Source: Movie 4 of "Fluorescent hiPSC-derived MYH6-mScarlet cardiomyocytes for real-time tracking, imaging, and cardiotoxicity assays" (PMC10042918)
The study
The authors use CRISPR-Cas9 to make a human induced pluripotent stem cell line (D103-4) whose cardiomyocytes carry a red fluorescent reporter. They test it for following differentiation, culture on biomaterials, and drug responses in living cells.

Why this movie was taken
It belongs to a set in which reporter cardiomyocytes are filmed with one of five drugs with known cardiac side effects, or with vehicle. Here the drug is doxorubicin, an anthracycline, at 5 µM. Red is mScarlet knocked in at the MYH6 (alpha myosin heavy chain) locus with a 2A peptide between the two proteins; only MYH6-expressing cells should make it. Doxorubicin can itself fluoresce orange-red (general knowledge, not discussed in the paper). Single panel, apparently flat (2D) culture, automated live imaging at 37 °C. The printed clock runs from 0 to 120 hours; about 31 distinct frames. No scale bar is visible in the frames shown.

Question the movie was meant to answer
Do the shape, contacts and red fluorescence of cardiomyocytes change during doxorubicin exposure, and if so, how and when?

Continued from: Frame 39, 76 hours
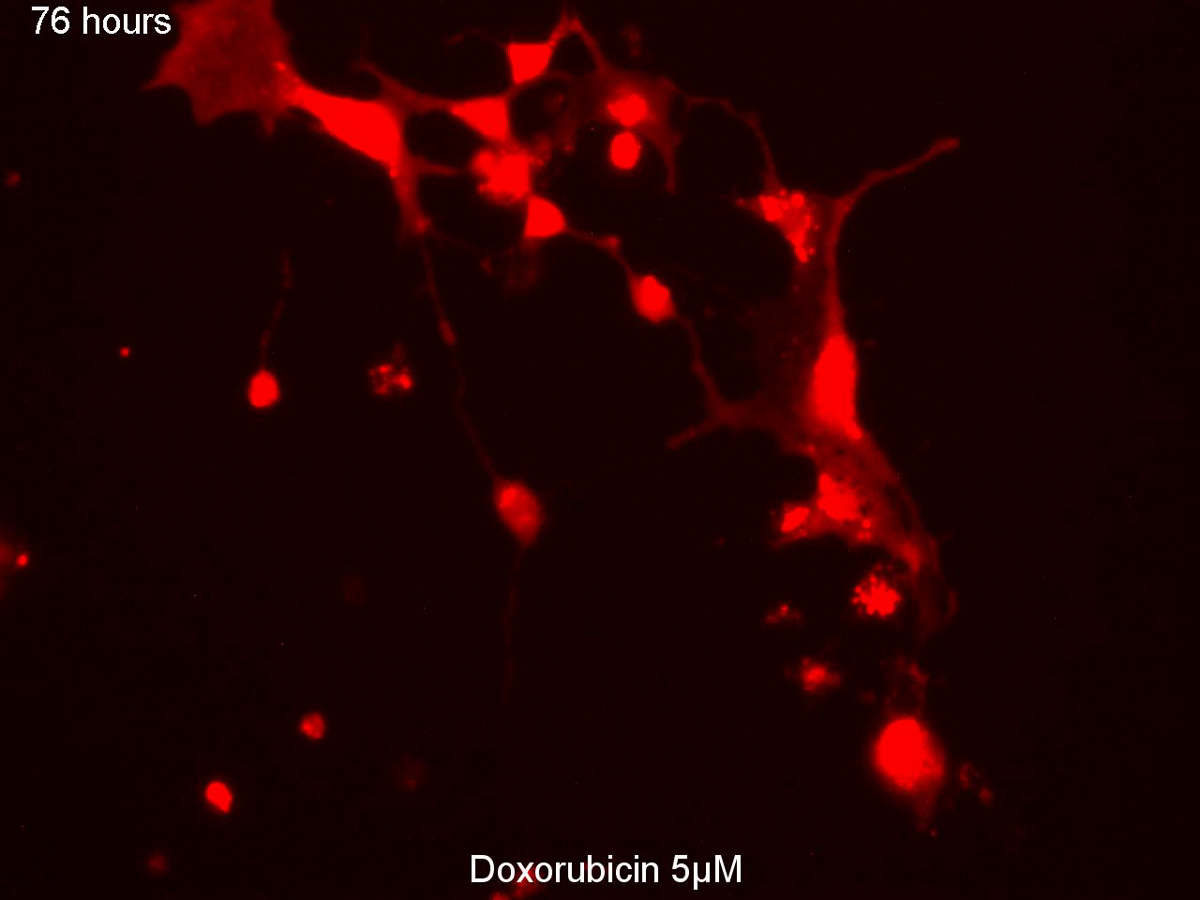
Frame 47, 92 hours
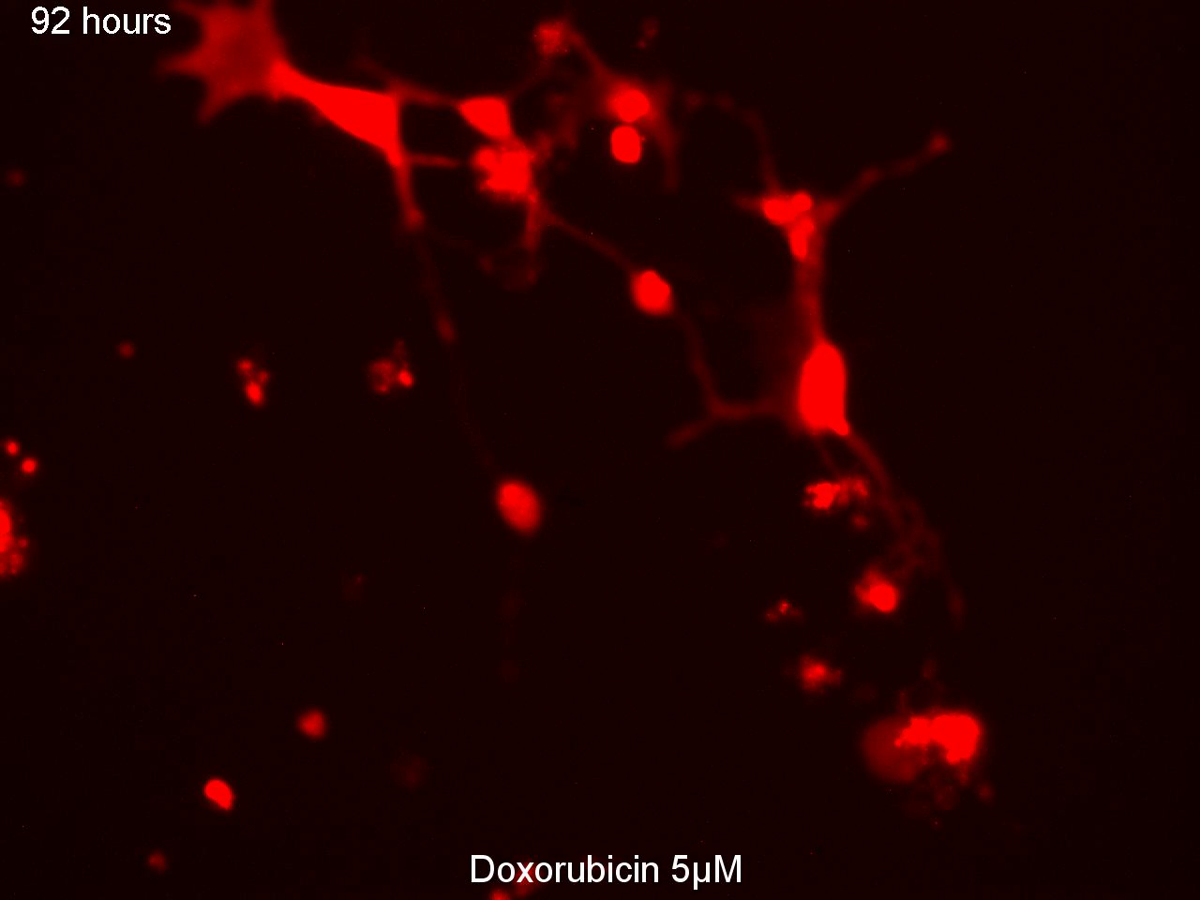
Death is still striking individual cardiomyocytes abruptly, now inside the upper network that had been holding out. The outlying cell with the beaded thread collapses to granules between 76 and 80 hours. Between 80 and 84, the vacuolated cytoplasm near the tail and the triangular cell below the central remnant both vanish, and between 88 and 92 the topmost triangular cell shrinks to a ragged remnant. Each region loses more than half its signal in a single step of 4 hours or less. Losing diffuse reporter that fast while granules and strands remain fits membrane rupture and escape of soluble mScarlet better than promoter shutdown, although the missing triangular cell could have detached.

The round tail cell takes a slower route: by 88 hours it has a large dim lobe beside its bright mass, which is clumped by 92. This is probably a swollen membrane blister, as in necrosis, though late apoptotic cells can look similar.

Survivors keep contracting. The large sheet cell becomes a spiky star with concave edges, and the outer cell's sheet narrows to a stalk, yet both retain strong reporter.

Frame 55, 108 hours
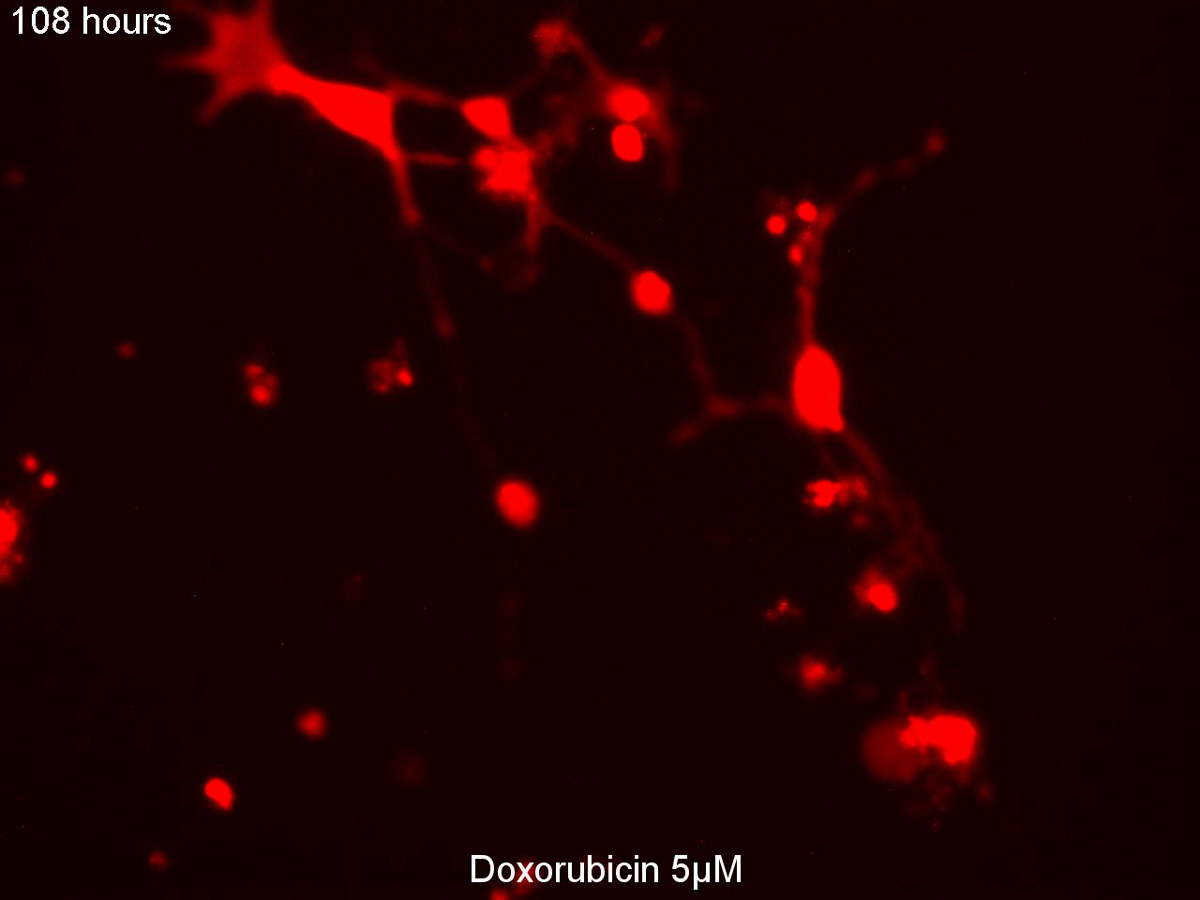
The remaining network is nearly static for 12 hours, then loses another cardiomyocyte abruptly. The forked cell above the bright outer cell keeps its shape until 104 hours. By 108 its diffuse reporter, side spike and upward strand are gone, leaving three small round bodies. These roughly match bright lobes already present at 92 hours, so they are probably dense, reporter-retaining remnants exposed when soluble mScarlet escaped, although apoptotic fragmentation could leave similar bodies. The process to the outer cell thins but still spans, and the dim haze beside that cell disappears in the same step, perhaps a thin sheet belonging to the dying cell. The outer cell itself stays bright and anchored.

Elsewhere, the star-shaped cell, the sheet remnants and the tail cell's blister scarcely change. Contraction has apparently stalled, perhaps because tension and adhesion balance or because energy is depleted. Retained mScarlet therefore shows that protein is still held in the cell, not that the cell is healthy or still transcribing MYH6.

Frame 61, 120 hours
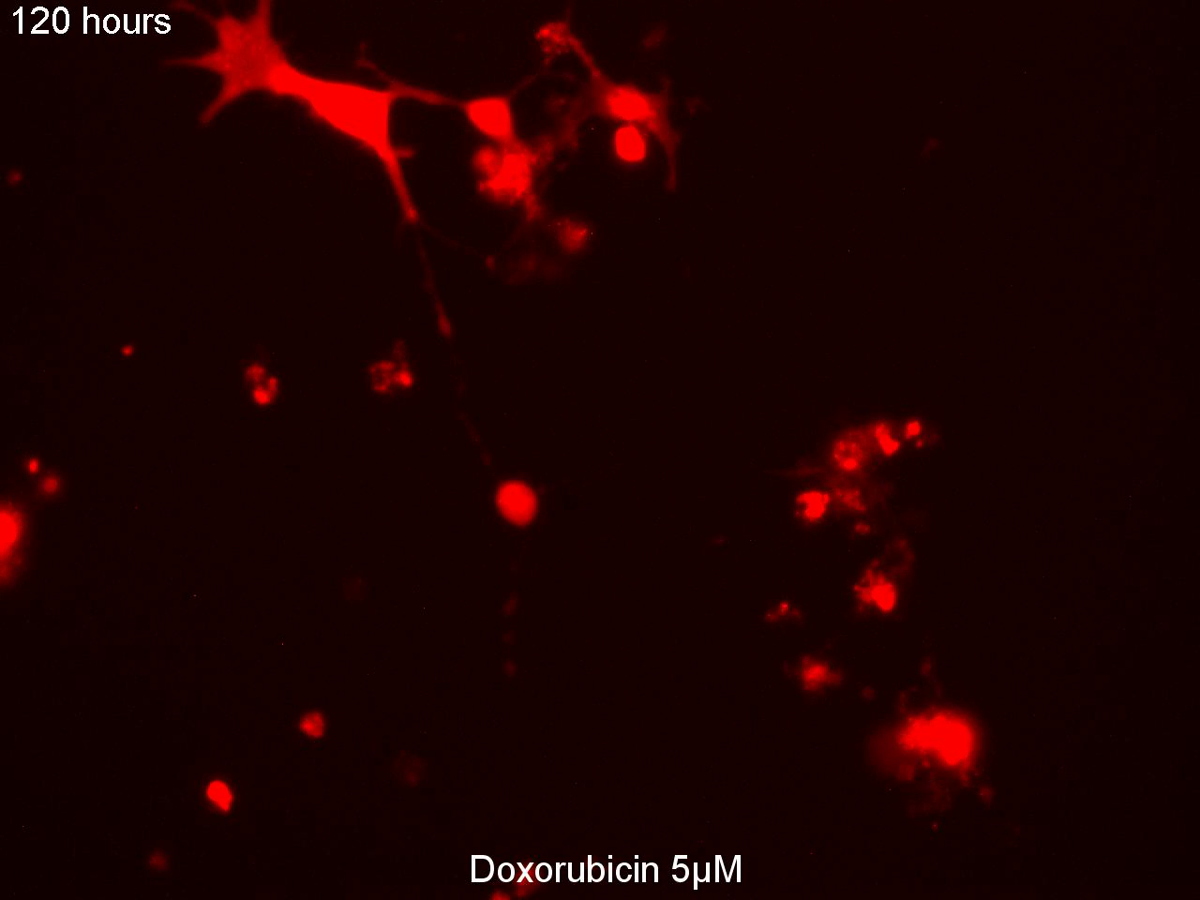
The last bridge on the island's outer side fails and takes two more cardiomyocytes with it. Between 108 and 112 hours the bright outer cell becomes a granular cluster slightly below its old position. Its long processes vanish, as do the three round bodies above it, which were perhaps pulled down into that cluster. The small oval cell, in the same step, springs back toward the central remnant and becomes a dim granular clump.

Opposite recoil suggests the strand still carried tension, so the earlier stall was probably a force balance. Rupture of one cell could have released its neighbour, or lost adhesion could have freed both; their order within those 4 hours is unresolved. Loss of diffuse reporter fits escaping soluble mScarlet.

The sheet cell's side strand retracts to a stub, and the tail cell's blister, steady until 112 hours, loses about half its signal by 120. The star-shaped and sheet cells and the thread-tethered round cell retain strong reporter, so the culture ends with uneven survival and no uniform MYH6 reporter loss.

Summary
These MYH6-expressing cardiomyocytes begin as a flat, connected island in which adhesion balances contractile tension. Over 120 hours in doxorubicin that balance probably fails, through retraction and then death cell by cell.

By 4 hours one cell has retracted and the central gap has grown by roughly 60%; by 12 hours several sheets are receding. By 20 hours bridges have thinned to threads, and by 32 hours the interior is arches and cables. The first abrupt losses come at 36–44 hours, in the bright central cell and its lobed neighbour. Further cells collapse at 48–60, 64–72 and 76–92 hours, leaving granular remnants, while survivors contract into spindles and stars. The network then nearly stalls until further losses at 104–112 hours.

Diffuse mScarlet usually disappears while granules remain, which fits membrane rupture and escape of soluble reporter. At 120 hours a few cells near the top and a thread-tethered round cell stay bright.

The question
Yes, all three change, in sequence. Shape and contacts go first: sheets retract from the first 4 hours, bridges thin by 20 hours and the interior opens by 32 hours. Reporter loss starts later, clearly by 40 hours, and follows individual cell collapse rather than uniform fading; survivors are bright at 92 and 120 hours. Over 120 hours the reporter-positive area falls by about 70% and total signal by about 65%.

The movie answers when and in what order clearly, to within 4 hours, because there is a new image only every 4 hours. The companion vehicle movie, one sparser field, ends with nearly the same area and signal as it began and shows no serial collapse, so drug-driven loss is likely. But vehicle cells also lose about 16% of their area by 32 hours, against about 19% here, so early retraction is not clearly a drug effect. How cells die is answered only partly: there is no death, membrane or sarcomere marker, focus varies, and brightness also rises as cells thicken.

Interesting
First, bridges seem to carry tension until late: the square cell recoils by 44 hours, and two cells move apart at 108–112 hours. Dying cells may therefore mechanically destabilise neighbours. Moderately sure of tension, unsure of cause. Laser-cut strands, or add blebbistatin before or during exposure and see whether retraction and death separate.

Second, granules outlast diffuse reporter in collapsed cells, as at 92 hours. They may be lysosomes holding acid-tolerant mScarlet (PMC10085801), lipofuscin or doxorubicin; similar clusters in vehicle make the drug an unlikely sole source. Fairly sure of the pattern, unsure of identity. Test with LysoTracker, spectral imaging and reporter-negative cells; add a membrane-impermeant dye and a caspase sensor to date rupture.

Third, the sheet and star-shaped cells brighten as they contract and survive to 120 hours beside dead neighbours. Their summed signal does not rise after 84 hours, so thickening probably explains much of it, though saturation hides some. The companion dense doxorubicin culture, titled a shutdown of fluorescence, loses most of its signal by 60 hours; here loss comes by whole cells. Doxorubicin does suppress myofilament gene transcription in other cardiomyocytes (PMC3332030), so a long-lived reporter could mask shutdown in survivors. Survival could reflect maturity, drug uptake or topoisomerase II isoform (PMC6584544). Low confidence. Measure MYH6 mRNA, cell volume and integrated signal, then stain survivors for TOP2A, TOP2B, γH2AX and sarcomeres.

